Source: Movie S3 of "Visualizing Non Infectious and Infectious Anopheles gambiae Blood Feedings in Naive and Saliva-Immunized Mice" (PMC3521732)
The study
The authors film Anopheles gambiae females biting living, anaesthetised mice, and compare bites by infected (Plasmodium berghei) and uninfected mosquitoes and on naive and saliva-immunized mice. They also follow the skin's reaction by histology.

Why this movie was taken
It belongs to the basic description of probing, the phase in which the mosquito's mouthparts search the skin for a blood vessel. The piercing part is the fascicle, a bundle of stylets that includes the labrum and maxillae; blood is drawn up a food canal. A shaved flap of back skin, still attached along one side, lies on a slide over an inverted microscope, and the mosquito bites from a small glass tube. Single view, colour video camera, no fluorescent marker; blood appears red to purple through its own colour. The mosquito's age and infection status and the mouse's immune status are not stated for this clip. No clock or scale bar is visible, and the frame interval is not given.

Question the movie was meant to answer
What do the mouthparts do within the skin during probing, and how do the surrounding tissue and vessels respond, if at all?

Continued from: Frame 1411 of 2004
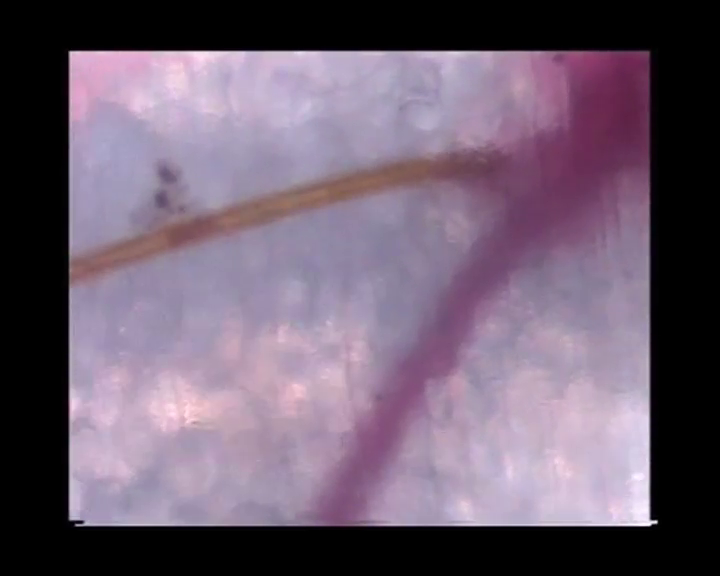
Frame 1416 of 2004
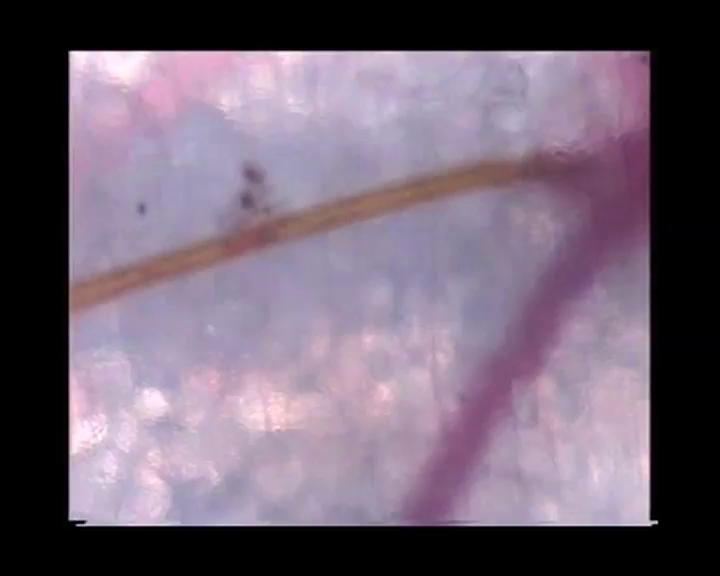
The fascicle has nearly stopped advancing and slides only slightly tipward along the path it opened. Vessel, fat cells and dark specks all shift together, probably because the slide is being moved to follow the mouthparts. The reddish segment on the shaft shifts a little less: it starts just on the vessel side of the specks and ends level with them. It had already come close to this position before slipping back, so this is more a small back-and-forth movement than a deeper drive. During insertion the labrum and maxillae are described as advancing and retracting in turn [PMC7376018], which could produce such shuttling, but the separate stylets cannot be followed here.

The shaft keeps the same gentle curve relative to the specks and emerges at the same place beside the vessel. The trailing part therefore follows the track made by the tip, rather than sweeping sideways through the fat.

Even with more tissue exposed ahead, the tip remains out of view, so whether it has reached another vessel is unknown. No blood appears along the visible track, and the near arm stays filled at about the same width.

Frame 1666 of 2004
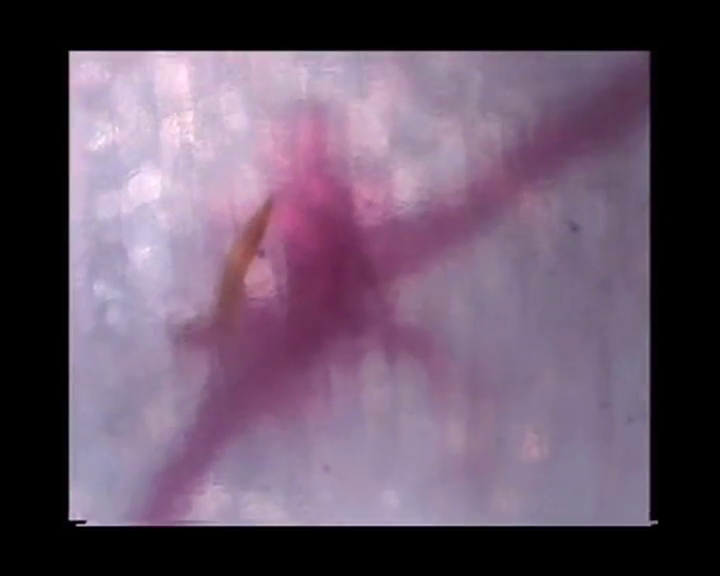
The mosquito abandons its long reach, withdraws the fascicle and redirects it toward the hematoma. The shaft stays extended with its tip out of view for most of the interval, then retracts along its own track, past the dark specks and back to the vessel, several times faster than it advanced. A very fine filament projects beyond the tapered tip, probably one stylet extending past the labrum, which fits a bundle of separately sliding parts. After the skin is shifted to bring the leak back into view, the shaft reappears near its previous exit beside the vessel. It now curves around a pale fat cell, with its tip against the pool's pink front.

As withdrawal begins, a reddish segment slides back toward the vessel with the shaft, but about twice as far behind the tip as the one I followed during the advance. A single mark fixed to the tip-bearing stylet would not do this. Blood shifted inside the canal, one stylet sliding on another, or a second mark could explain it.

The vacated track shows no bleeding, and the faintly purplish tissue around its far end does not redden as the tip leaves, so the long reach probably opened no sizeable vessel there. A ragged brown patch stays with the specks as the shaft retracts, so it is tissue or pigment. A short dark stub at the old exit could be a blood-stained track mouth.

Both vessel arms remain filled and the hematoma persists without clear growth. The tip may be sampling spilled blood, but drinking is still not shown.

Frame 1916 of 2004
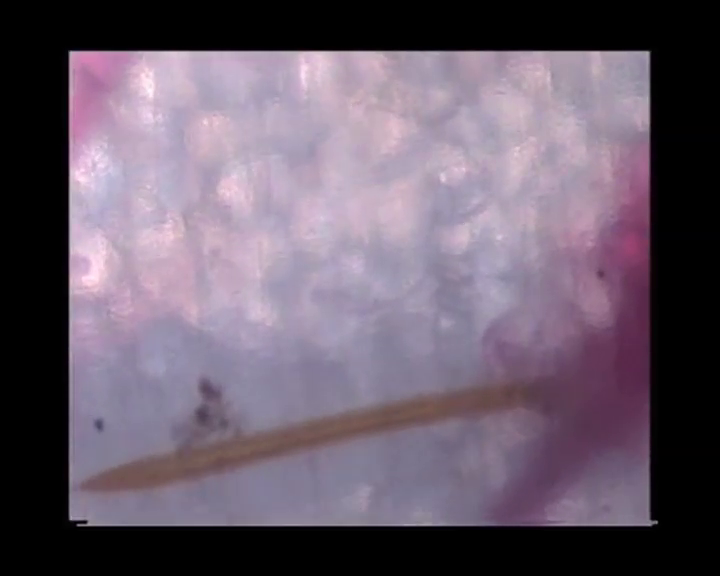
The mosquito abandons the spilled blood and sends the fascicle on another long search through the fat-poor strip. The shaft at the pool's pink front shortens to a point near the vessel, then disappears. A blunt, tapered tip next emerges from the same region, aimed away from the vessel, and extends past the dark specks. Although the field moves to follow it, the shaft lengthens relative to the tissue, so it is really advancing. It passes close beside the ragged brown patch and may be reusing its earlier track.

No red column shows along the exposed shaft, and the tip lies outside any visible vessel, so drinking is unlikely at this moment. The lengthwise lines fit stylets lying side by side or the edges of the food canal.

The dark stub at the old exit dissolves into pink haze as the shaft withdraws, so my track-mouth reading is doubtful. A rounded body there later gains a purple rim, perhaps a fat cell outlined by seeped blood, though focus could contribute. The hematoma otherwise shows no clear growth, and the vessel stays filled.

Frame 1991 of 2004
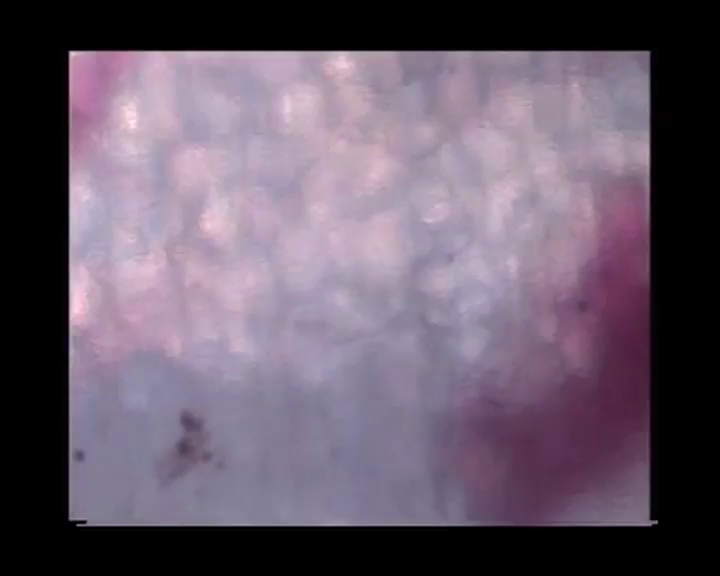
The mosquito ends this search too, pulling the fascicle back out of the fat-poor strip, and blood then spreads or is drawn over the place where it emerged. The shaft first edges slightly farther out, hesitates, then retracts quickly. A faint, fine filament trails beyond the blunt tip, again consistent with one stylet protruding past the labrum, before the bundle disappears beside the vessel.

Soon afterward, a purplish-red bulge widens the blood-filled margin at the exit and covers neighbouring pale fat cells. Its edge moves closer to both the dark specks and the small spot near the vessel, so the shared tissue shift does not explain it. Withdrawal may have unplugged a leak or tugged blood and vessel wall sideways. Blurring probably exaggerates the widening, and a similar bulge earlier partly reversed, so fresh bleeding is not certain.

The exposed track stays bloodless, suggesting it opened no sizeable vessel. The near arm remains filled without clear constriction. Drinking is still not shown.

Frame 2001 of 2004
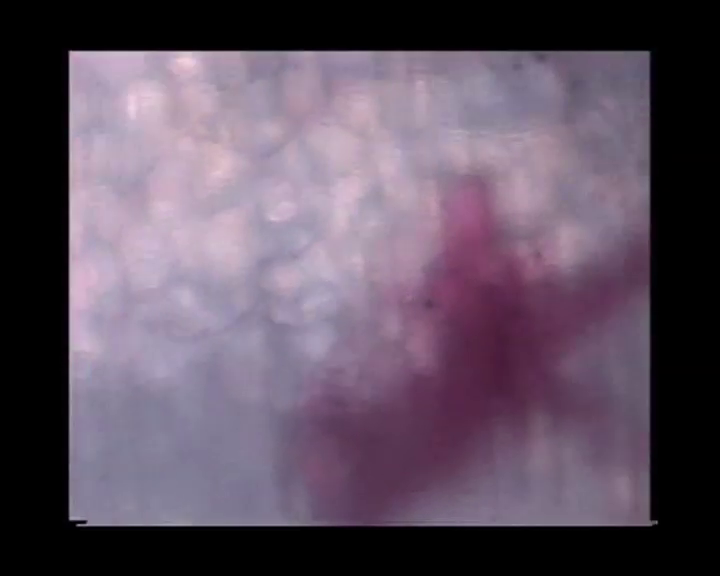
The fascicle stays out of view and the hematoma does not measurably grow over these last frames. Near arm, pool, fat cells and the small dark spot all slide together by about the same distance, quickly and then almost to rest, so the skin or slide is being moved back to show the leak. The bulge where the stylets withdrew keeps its distance from the spot and the neighbouring pale fat cells: it is neither still spreading nor, so far, reversing like the earlier one. This fits blood that has settled or is held back by tissue pressure, though the interval is too short to exclude slow seepage.

With the whole leak in view again, the vessel is blood-filled in both arms, the far one paler and narrower. A pink finger of blood still extends into the fat, and a fainter tongue crosses to the other side. Repeated probing has thus left a lasting hemorrhage without visible vessel collapse or progressive constriction. Flow, clotting and drinking remain undemonstrated.

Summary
The mosquito searches the skin by repeatedly extending, bending, withdrawing and redirecting its fascicle, and the skin responds mainly passively, by bleeding. Times are frame numbers, since no clock is shown. Beside a blood-filled vessel, probably a venule, a brownish shaft makes short strokes and shrinks from view by frame 111. Blood then bursts into the fat by frame 131 and forms a hematoma on both sides of the vessel by 216, probably after a stylet puncture. Vessel pressure likely drives this spread, while packed fat cells and rising tissue pressure slow it. The fascicle grows out from the pool along the far arm and makes short strokes there (216–366), reappears on the other side of the pool (556), strokes several times with its stylets splayed (to 806), and strokes again (to 1026). It then reaches far into fat-poor tissue (1236), retracts and extends along a new path (1411), where it stalls and shuttles slightly (1416). It withdraws and turns toward the pool (1666), makes another long reach (1916), then retracts as a bulge forms at its exit (1991). At the end the hemorrhage persists and both vessel arms remain blood-filled.

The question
The movie answers this partly. It clearly shows that the mouthparts probe actively: the fascicle curves, advances and retracts relative to tissue, and takes different directions from one region (321, 556, 1236, 1411, 1666, 1916). Long withdrawals are several times faster than advances. The surrounding vessel leaks, and blood infiltrates between fat cells (131–216), but the puncture itself is not resolved. Later bulges accompany withdrawal (1026, 1991); the first partly reversed, so tugging or focus may contribute. The vessel neither collapses nor visibly constricts; a paler segment near the leak (366–491) is not clearly narrower. Exposed long-reach tracks show no bleeding (1411, 1666, 1991). Flow, clotting, saliva release and drinking are not demonstrated.

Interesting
1. Two fine filaments splay beside the shaft, one straight and one curling around a fat cell (556–806), and a filament projects beyond the tip, most clearly in withdrawals (1236–1411, 1666, 1991). Another clip of this study also shows splayed stylets, and the labrum and maxillae are described as reciprocating during insertion [PMC7376018]. I am fairly confident that the filaments belong to the bundle, less so of their identity. High-speed, high-resolution imaging compared with dissected mouthparts could test this.

2. The advancing shaft keeps its curve, so the trailing part apparently follows the tip's track, which would limit sideways tearing (1411–1416). A reddish segment on it moves tipward during the advance, but in the withdrawal a reddish segment lies about twice as far behind the tip (1666). Blood in the canal, sliding stylets or two separate marks could explain this. I am confident of the change in distance, unsure of its cause. Tracking several shaft features in three dimensions, with labelled blood, could test it.

3. The mosquito resumes long searches after touching or approaching the pool's front (1666–1916). Spilled blood may be insufficient to trigger sustained feeding, or its tip may never have entered the pool. I am confident that searching resumed but unsure why. Labelled blood cells, with simultaneous imaging of the food canal and abdomen, could show whether it sampled or drank.

